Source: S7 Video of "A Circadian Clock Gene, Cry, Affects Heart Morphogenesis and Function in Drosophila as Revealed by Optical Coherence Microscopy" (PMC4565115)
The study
The authors use label-free optical coherence microscopy (OCM) to image the heart of living Drosophila from larva through pupa to adult, measuring heart structure and function. They compare control flies (24B-GAL4/+) with flies in which the circadian clock gene dCry is silenced by RNAi in heart and mesoderm.

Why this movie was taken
It is one of a series of M-mode (2D + time) recordings at successive developmental stages. This one is an anaesthetised adult on day 1, imaged in transverse section around abdominal segment A1. The caption does not give the genotype; it is probably the control. Top: greyscale OCM image, where brightness is backscattered light, with no fluorescent marker. Bottom: plot of heart chamber area (µm², 0 to 10000), obtained by segmenting the heart, against time; a red asterisk marks the current time point. The time axis runs from 0 to about 6.2 s over 399 frames (acquisition was at 128 frames per second). No scale bar.

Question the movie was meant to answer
How does the heart chamber's cross-section change over time at this stage, and with what rate, size and regularity?

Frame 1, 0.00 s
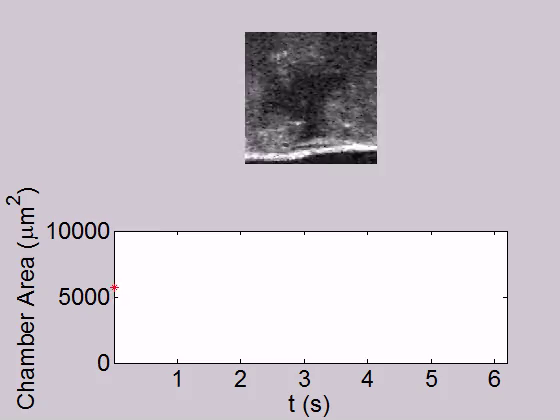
The fly's heart is a muscular tube under the dorsal midline of the abdomen, seen here in cross-section near A1, where the adult tube widens into the conical chamber. From other work, its wall is a single layer of paired cardiomyocytes whose circular myofibrils squeeze the lumen, with a layer of longitudinal muscle beneath. The beat is myogenic: calcium entry triggers contraction, potassium currents end it, and the tube refills with hemolymph through valved ostia as elastic attachments and alary muscles help hold it open. Because circulation is open, this pump moves nutrients, hormones and immune cells, while tracheae carry the oxygen.

In this day-1 adult, freshly rebuilt by metamorphosis, the strongly scattering band is the dorsal cuticle, and the dark region internal to it is the weakly scattering, hemolymph-filled lumen, bordered by brighter tissue that probably includes heart wall and fat body. The chamber is open, at about 5,700 µm², but one time point cannot say whether it is fully relaxed or partway through filling or emptying. The area trace will reveal how deeply, how often and how regularly the cardiomyocytes close it, although anaesthesia may alter the rate and one plane cannot show the direction of flow.

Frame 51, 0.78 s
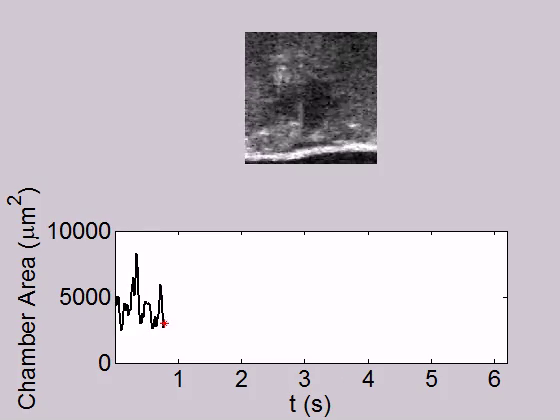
The heart is pumping quickly but unevenly, with four contractions by 0.78 s. Near 0.11, 0.41, 0.59 and 0.77 s the cardiomyocytes narrow the lumen to about 2,500-3,000 µm², and scattering tissue, probably dorsal heart wall, closes the dark channel that otherwise reaches toward the dorsal cuticle. The gaps between beats are about 0.3, 0.18 and 0.18 s. The smaller humps between them, including a dip near 0.65 s, are probably not beats, because the channel stays open through them and the faint lumen borders make the area waver.

The longest gap brings the fullest chamber, which refills to about 8,300 µm² near 0.34 s, then loses over 60% of that area in under 0.1 s. This fits near-synchronous calcium-triggered shortening of the circular myofibrils, with slower relaxation and elastic recoil reopening the tube. The next fillings reach only about 4,600 and 6,000 µm², perhaps because those beats come before filling is complete, although the height of the tallest spike may be exaggerated.

A thin scattering strand crosses the narrowed lumen at all four contractions, leaving a dark pocket on each side. The known adult heart valves form in A2-A4 (PMC5044875), so in this plane inward-drawn or folded wall is likelier than a valve flap. The lumen does not close completely here.

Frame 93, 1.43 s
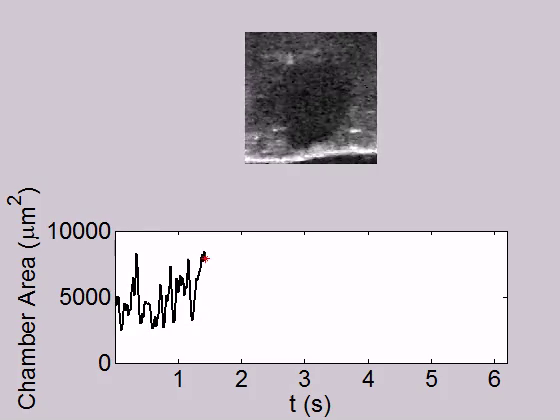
The heart keeps beating irregularly but now fills more fully, ending this interval distended at about 8,000 µm² after a crest near 8,400. Deep contractions narrow it to about 3,100-3,300 µm² near 0.93 and 1.23 s, each removing nearly 60% of the area within several hundredths of a second. The 0.3 s between them is one long filling: the trace wavers between 5,100 and 6,600 µm², but the lumen stays open toward the dorsal cuticle and darkens steadily to a crest near 7,900, so no beat, even a weak one, is visible there. It is about twice the length of the preceding cycle, so a beat may have been skipped or delayed.

The latest refill also takes nearly 0.2 s, as expected for relaxation and elastic recoil. The lumen then reaches almost to the dorsal cuticle, whereas during contraction scattering tissue occupies that space. The wide chamber seen now makes the earlier 8,300 µm² spike more credible. An earlier refill to 7,300 took only about 0.1 s, so short filling time alone does not explain the small early beats.

The strand across the lumen returns at both contractions and vanishes on refilling, linking it to wall movement: probably infolded or inward-drawn wall.

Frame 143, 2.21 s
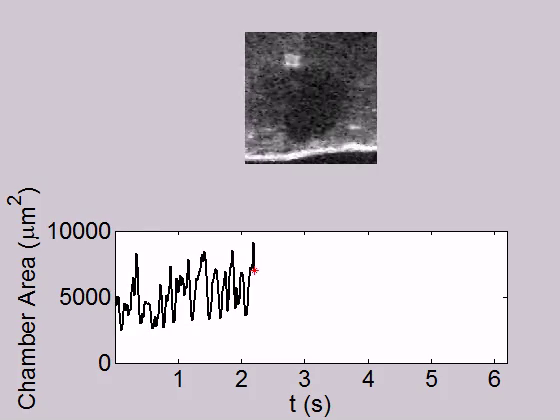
The heart has shifted into a faster, more even run, with deep contractions near 1.49, 1.66, 1.79, 1.95 and 2.07 s, or roughly 7 per second. Most excursions now return to about 7,000 µm² or more, so the cardiomyocytes are probably firing and relaxing more consistently than at the start. The trace plunges to about 4,200 µm² near 1.92 s, but the lumen is still wide open then, so that low is probably a segmentation failure. The real contraction follows at about 1.95 s, when the lumen has shrunk and scattering tissue lies under the dorsal cuticle. It and the beat at 1.79 s leave about 3,900-4,500 µm² undrained, against 3,300-3,600 for the others, a difference small enough to be partly tracing error.

Several refills take only about 0.1 s, barely longer than contraction, so the slow refill before 1.43 s was not typical.

The strand across the lumen is clear only at the 1.67 s contraction, so the chamber can contract deeply without showing it. At the 2.09 s trough the lumen is small and rounded, with scattering tissue between it and the dorsal cuticle. By 2.21 s it again nears the cuticle, consistent with the dorsal wall pulling inward and recoiling. The peak near 9,100 µm² falls to 7,000 almost at once, so it may be partly a segmentation jump, or the next contraction starting.

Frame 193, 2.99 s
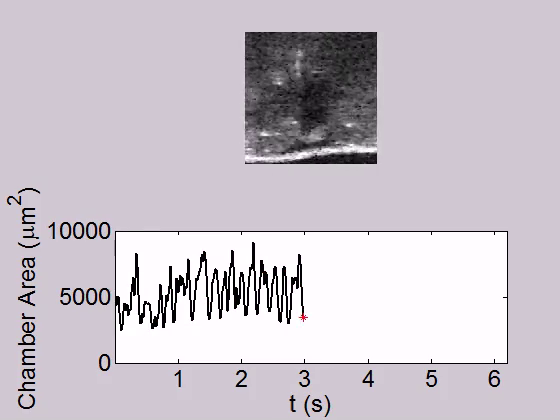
The heart keeps up a strong but still uneven rhythm, with five deep contractions near 2.25, 2.44, 2.62, 2.74 and 2.99 s. Their spacing of 0.13-0.24 s averages 5-6 beats per second, slightly slower than the preceding run. The lumen narrows to about 3,000-3,900 µm², losing roughly half to 60% of its area without closing.

The fall after the 9,100 µm² peak continued straight to about 3,700, so it was a contraction beginning, although the peak's height remains uncertain.

The latest cycle is longer because the chamber pauses near 6,000-6,500 µm² before swelling to 8,200 and contracting in under 0.1 s. A neighbouring segment contracting first may push hemolymph into this plane, but late recoil or segmentation error could also explain the swelling.

At 2.60 and 2.99 s, scattering tissue, probably dorsal heart wall, draws inward and leaves a dark gap beneath the cuticle, perhaps hemolymph-filled. The gap narrows again when the chamber is wide, supporting wall recoil.

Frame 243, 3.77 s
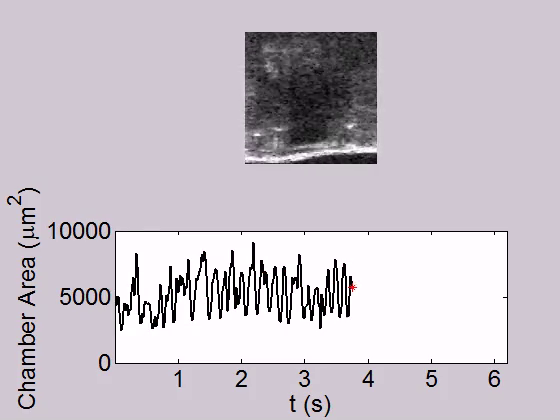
The heart passes through a brief uneven spell, then settles into its fastest and most regular run so far. After the 2.99 s contraction it refills only to about 5,900 µm² before contracting again near 3.11 s, just 0.12 s later, when the lumen is small and scattering tissue fills the space beneath the dorsal cuticle. The trace then reaches about 5,700 µm² before plunging to 2,600 at 3.26 s. Yet the chamber is widening throughout that fall, with dark lumen nearly reaching the cuticle, so this low is almost certainly a segmentation failure. The heart was still filling and next contracted near 3.32 s, making the slump false and the cycle about 0.2 s long. Segmentation can therefore invent contractions as well as exaggerate peaks.

From 3.32 s, troughs of about 3,500-3,900 µm² recur every 0.12-0.14 s, near 8 beats per second, with crests mostly 7,100-7,900. Refilling stays deep despite the pace, suggesting that the cardiomyocytes relax quickly, probably through prompt calcium removal and repolarisation. The latest crest is lower, about 6,600, and the lumen is still open at 5,800.

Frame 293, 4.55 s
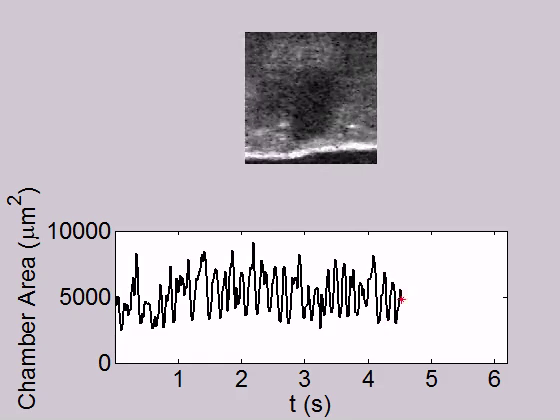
The heart keeps contracting at a fast, only slightly varying pace but fills less and less. The previous crest was only notched at 5,800 µm²: it went on to about 7,100 before contracting to 3,600. The beat near 3.98 s leaves about 4,300 µm², a little more than its neighbours, but the dorsal wall tissue draws inward as far as before, so it was at most a slightly shallower contraction and part of the difference may be tracing error. After it comes a longer cycle of about 0.19 s: refilling reaches 8,100, and the following contraction removes over 60% of that area by about 4.17 s, when the lumen is small and scattering tissue separates it from the dorsal cuticle.

Later troughs stay near 3,000-3,300 µm², about 0.14-0.16 s apart, while crests fall through 6,900 and 6,100 to about 5,600. The cardiomyocytes therefore still shorten fully, and the loss lies in filling. The cycles are shorter than the one that filled to 8,100, so filling time probably contributes, as may incomplete relaxation or reduced hemolymph return. The deeper tissue looks much as it did during the preceding run, which argues against a sudden shift of the imaged plane. The lumen is now narrower and partly emptied, at about 4,800.

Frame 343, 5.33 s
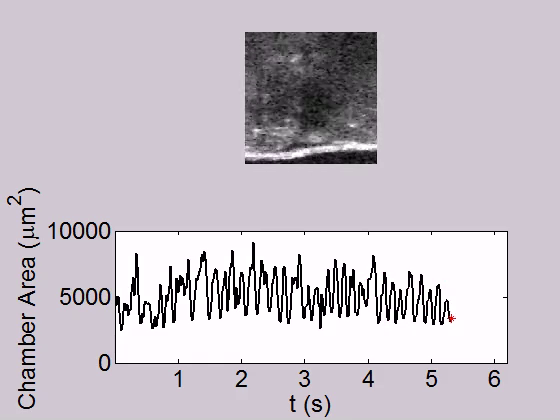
The heart keeps beating at about 7 per second, but filling recovers only briefly before shrinking again. Contractions come near 4.58, 4.76, 4.91, 5.04, 5.18 and 5.31 s, the last just ending now. The cardiomyocytes squeeze to a steady 2,900-3,400 µm², while crests go from 6,900 and 6,700 to 5,600, 5,950 and finally about 4,750. The area change per beat thus falls from over 50% to roughly a third, which again points to refilling rather than shortening.

The two fuller beats had slightly longer cycles, so shorter filling time may contribute. It cannot be the whole cause, because the run after 3.32 s refilled to over 7,000 at a similar pace. Reduced hemolymph return or stiffer, incompletely relaxed muscle are possible. From about 4.67 s the diffuse scattering beneath the lumen gives way to a compact bright spot like that seen between 2.1 and 2.9 s, when filling was good, so the imaged plane or the tissue under the heart may be moving, but this change does not track the loss of filling.

Near 4.67 s the lumen almost reached the dorsal cuticle. At successive troughs since, the wall tissue has drawn inward and left a thin dark gap beneath the cuticle, confirming real contractions.

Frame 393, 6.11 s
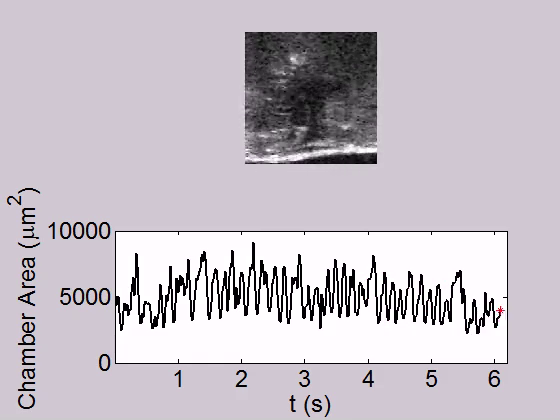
The heart pauses long enough to refill, contracts hard, then makes two more full contractions separated by another long, poorly filled cycle. After 5.33 s the chamber opens quickly to about 6,100 µm², then creeps to 7,000, with dark lumen nearly reaching the dorsal cuticle. The next trough, near 5.59 s, comes about 0.27 s after the last, roughly two usual cycles, suggesting a skipped or delayed beat. This prompt recovery supports short filling time as part of the earlier decline.

That contraction takes the traced area down by about two-thirds, to 2,300 µm², while scattering tissue fills the space beneath the cuticle. The strand is plain again here and at the next two contractions, with a dark pocket on each side, so the lowest areas may leave part of the lumen uncounted and the beat need not be stronger than before.

After a contraction near 5.75 s, the lumen stays open toward the cuticle for over 0.2 s although the trace jumps between 2,800 and 5,400 µm², so those jumps are probably tracing error, not shallow beats. The next contraction comes at about 6.03 s. The open lumen is nevertheless truly narrower than in the middle of the recording, with brighter tissue pressing in at one side, as in the first 0.8 s. Either the heart has returned to a poorly filled state, or a different level of the tube now lies in the plane.

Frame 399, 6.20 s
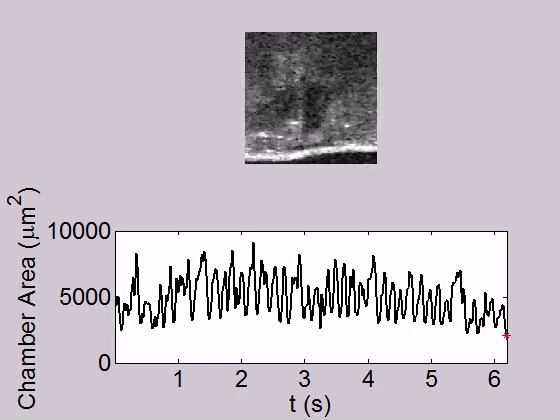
The heart ends the recording in another fast contraction after a weak filling. The lumen crests at only about 4,400 µm², then loses just over half its area in roughly 0.05 s, reaching about 2,100 µm², the lowest value in the trace. The squeeze is real: the lumen, which ran almost to the dorsal cuticle, draws inward and scattering tissue fills the space behind it. The cardiomyocytes therefore still shorten briskly after poor filling.

The strand across the lumen reappears as the chamber narrows. It has been seen only in narrowed or partly refilled chambers, but it was faint or absent at many equally real contractions in the middle of the recording, so it depends on the heart's position or state as well as on contraction. Infolded wall is likelier than a valve, though the image cannot identify it. A dark pocket persists on each side of it, so if segmentation counted only one, the final area is too low.

Overall, this heart beats about 5-8 times per second in its clearer runs, usually losing about half its area, with contraction more consistent than filling. Six seconds under anaesthesia cannot tell whether that unevenness is typical of day 1.

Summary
The adult fly heart is a myogenic muscular tube: circular myofibrils squeeze hemolymph from the lumen, then relaxation and elastic recoil reopen it. This chamber beat throughout, 36 times from 0.11 to 6.20 s, but with uneven spacing and filling. Until about 0.8 s the open lumen was often small. Filling then improved, reaching about 8,400 µm² near 1.4 s after two long cycles, and beats of about 5-7 per second followed until 3 s. Apparent lows at 1.92 and 3.26 s were almost certainly segmentation failures, because the lumen was wide open. The fastest regular run, near 8 per second, began at 3.3 s. From 4.2 to 5.3 s the cardiomyocytes still emptied the chamber to about 3,000 µm², while refilling fell, recovered briefly and fell again. A longer cycle then allowed refilling to 7,000 µm² before the contraction at 5.59 s. Contractions at 5.75, 6.03 and 6.20 s followed poorer fillings, ending at about 2,100 µm².

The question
The movie answers this largely for rate, less surely for size. Inward movement of the dorsal wall marks each beat independently of the plotted area, and gives 5.7 contractions per second overall, with runs at 7-8. Intervals range from 0.11 to 0.31 s and vary by about 30% around their mean, so regularity is only moderate. The lumen usually swings between about 3,000-4,000 and 5,000-8,000 µm², typically losing about half its area without closing. Faint borders make individual areas uncertain, especially at 1.92, 3.26, 5.8-6.0 and 6.20 s. The rate relies on the plotted axis, since 399 frames at 128 per second would span only 3.1 s; alternate frames may be shown. The axis is plausible: on the same axis the late-pupal heart beats at about 2.8 per second, and similar imaging of an example fly gave 2.5 in the late pupa and 5.7 in the adult (PMC7324573).

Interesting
1. Filling varies more than emptying, especially from 4.2 to 5.3 s. Between 1.3 and 5.6 s longer cycles tended to fill more, so filling time probably matters, but the fast run at 3.3 s filled well, so hemolymph return or incomplete relaxation may too. Confidence is moderate. Longer recordings with manual tracing could test the relation, and cardiomyocyte GCaMP could show whether calcium clears between beats.

2. Five cycles of 0.25-0.31 s, near twice the common 0.13-0.16 s, interrupt the rhythm: three before 1.5 s and two after 5.3 s. They could be skipped beats, or accompany a change of pacemaker, since the adult fly heart periodically drives flow backward (PMC11925464). Confidence is high for the long cycles, low for their cause. Imaging two segments together would reveal wave direction, and lighter anaesthesia would test its influence.

3. A scattering strand crosses the narrowed lumen at every contraction before 1.3 s and from 5.59 s on, but is faint or missing at most in between. The same two periods share a narrower open lumen and tissue pressing in at one side, so a shift of the tube through the plane could explain both the strand and part of the poor filling. Adult valves form in A2-A4 (PMC5044875), so infolded wall is likelier near A1. Confidence is fair for the pattern, low for identity. Serial OCM planes and fluorescently labelled heart muscle could distinguish these.

